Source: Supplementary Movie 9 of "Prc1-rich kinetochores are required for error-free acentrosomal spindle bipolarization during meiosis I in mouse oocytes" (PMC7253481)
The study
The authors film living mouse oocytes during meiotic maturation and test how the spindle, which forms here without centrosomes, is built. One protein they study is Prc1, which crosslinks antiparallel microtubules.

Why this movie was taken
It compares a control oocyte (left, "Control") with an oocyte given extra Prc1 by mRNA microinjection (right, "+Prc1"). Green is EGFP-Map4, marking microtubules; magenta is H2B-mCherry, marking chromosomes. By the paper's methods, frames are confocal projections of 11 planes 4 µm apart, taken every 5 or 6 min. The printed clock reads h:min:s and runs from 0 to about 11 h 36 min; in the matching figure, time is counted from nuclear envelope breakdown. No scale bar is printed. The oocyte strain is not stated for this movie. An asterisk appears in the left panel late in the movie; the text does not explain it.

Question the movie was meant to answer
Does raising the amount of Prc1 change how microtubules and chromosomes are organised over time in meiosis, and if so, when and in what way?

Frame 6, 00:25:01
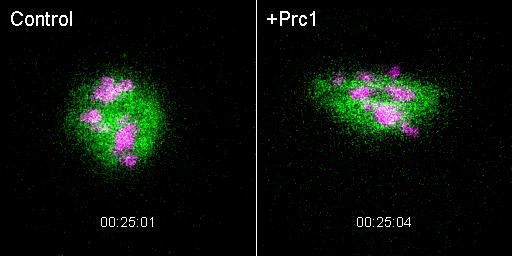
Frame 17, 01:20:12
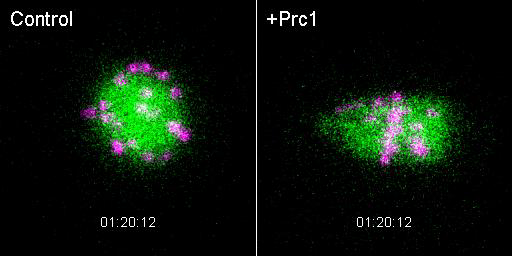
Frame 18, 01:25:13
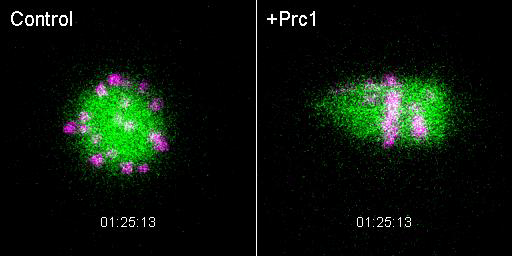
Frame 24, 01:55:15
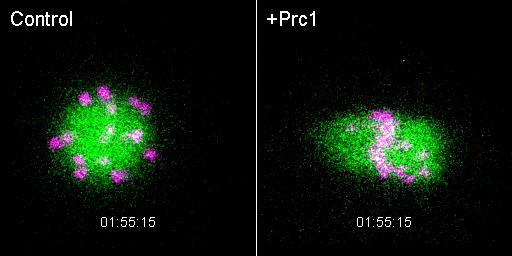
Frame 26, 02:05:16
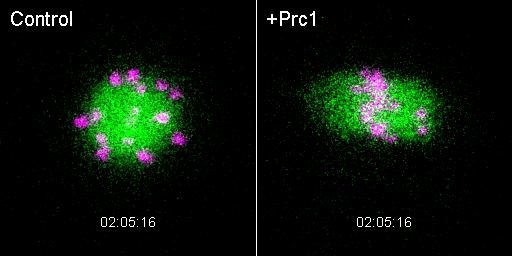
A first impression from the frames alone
With extra Prc1 the array skips the prolonged ball stage and stays elongated. Seen: the +Prc1 Map4 array is elongated by 15-25 min and stays so through 2 h 40 min. The control stays a ball for more than 3 h. Known: Prc1 bundles antiparallel overlaps, and bipolarity normally emerges slowly in mouse oocytes. Inference: antiparallel overlap may be limiting for breaking the ball's symmetry, so extra crosslinker could fix the first axis that appears. Brief early elongation also occurs in controls, so the unusual feature is that this array fails to round up.

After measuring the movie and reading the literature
Extra Prc1 lets spindles skip the ball stage
In the one filmed mouse egg cell given extra Prc1, the cell-division spindle is elongated within minutes and never rounds into the hours-long ball seen in the control cell, which is the result the source paper itself states and counts in nine cells per group.

The tests that would prove the mechanism are missing: I found no binding-dead Prc1, no dose series for timing and no correction for starting layout, and the movie holds one oocyte per arm.

The observation itself is real. In the +Prc1 oocyte, microtubules join two opposed Map4 foci within 5-10 minutes and the array stays long: the in-plane aspect ratio over frames 4-33 has a median of 1.86 and never falls below 1.72, against 1.11 in the control. Moments give the same answer. The ratio exceeds 1.2 in 44 of 44 frames to frame 47, against 8 of 44 in the control, which elongates briefly at 35-65 min, relaxes, and elongates for good at about 3 h 55 min.

Across four movies, 6 of 6 measured oocytes without extra Prc1 show an early elongation (peak 1.38-2.67) and then round up to 1.05 or less; the one +Prc1 oocyte does not. The siPrc1 oocyte also starts with two opposed foci, so that layout alone does not hold elongation, although it lacks Prc1 and is not a layout-matched normal oocyte. Two Ndc80-deleted oocytes were excluded as irregular.

The paper already says this: +Prc1 oocytes 'skipped the lengthy phase and rapidly established a bipolar-shaped spindle'. Fig. 6d,e plots nine oocytes per group, scored in 3D. Eight of 9 +Prc1 oocytes are stable by about half an hour and one at about 2.1 h; controls take about 1.3-3.9 h (read by eye). Against a universal skip, 2 of 9 +Prc1 oocytes still had transient bipolar episodes. The nearest other paper opened, on HSET, describes the same phenotype, 'skipping the microtubule ball stage'.

The interpretation is partly supported. Gain and loss of Prc1 shift timing in opposite directions, and extra Prc1 coats spindle microtubules. That antiparallel crosslinking is the active step, and the limiting one, is inference; HSET shows that another crosslinker can shorten the stage in otherwise normal oocytes, though only Prc1 rescued Ndc80-deleted ones.

One idea was left: that Prc1 holds the first axis. The +Prc1 axis follows its first two foci within 10.5 degrees to 2 h 40 min. But it turns 46 degrees later, and two control oocytes also return to within 10 and 19 degrees of their early axis, so this is not shown to be special. The no-collapse part can be read from Fig. 6d. The finding is the paper's own result and scores low.

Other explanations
1. Starting layout alone (two opposed Map4 foci): about 5%. For: the +Prc1 oocyte starts with two opposed foci, the control with several. Against: siPrc1 also starts with two opposed foci (AR 2.49 at frame 4) and is 1.10 by frame 15; Movie 6 control falls from 2.02 to 1.01, Ndc80-WT rescue from 1.75 to 1.01. Limits: siPrc1 lacks Prc1, so it is not a layout-matched normal oocyte, and the paper reports no layout covariate.
2. Control viewed end-on: under 3%. Against: 3D inset at 2 h is rounded, chromosomes surround the ball.
3. Threshold, brightness or saturation: under 2%. Against: unchanged by threshold or method.
4. A general effect of extra crosslinker rather than Prc1 specifically: open, and compatible with the best explanation. For: HSET overexpression also skips the ball. Against, from another assay: in Ndc80-deleted oocytes only Prc1, not HSET, Kif11 or HURP, significantly rescued bipolarity (Fig. 5c).

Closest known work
PMC7253481 (source, opened): the same movie, claim and explanation, n = 9 and 9.
PMC5797964 (EMBO Rep 2018, opened): nearest other paper. Slight HSET overexpression in mouse MI gives bipolarity at 1 h 19 min instead of 4 h 3 min, 'skipping the microtubule ball stage'. Same phenotype; differs in being a kinesin-14 motor.
PMC12457643 (KIF11 haploinsufficiency) and PMC12214816 (MPS1 inhibition delays bipolarization): abstracts only; related regulators, no extra Prc1 in the abstracts seen.
Left as new: nothing established; only an untested axis detail in one oocyte.

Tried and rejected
Threshold changes, a moment-based shape measure, saturation and brightness: none explains the contrast. Starting layout: not enough by itself. Axis memory as a special effect of Prc1: tested by comparing early and late axes; weakened, because 2 controls match within 19 degrees while the +Prc1 axis moves 46 degrees, with oocyte rotation uncorrected. Ndc80-deleted arrays excluded as irregular. Movie 4 unusable; Movie 8 viewed only, no clear skipped stage.

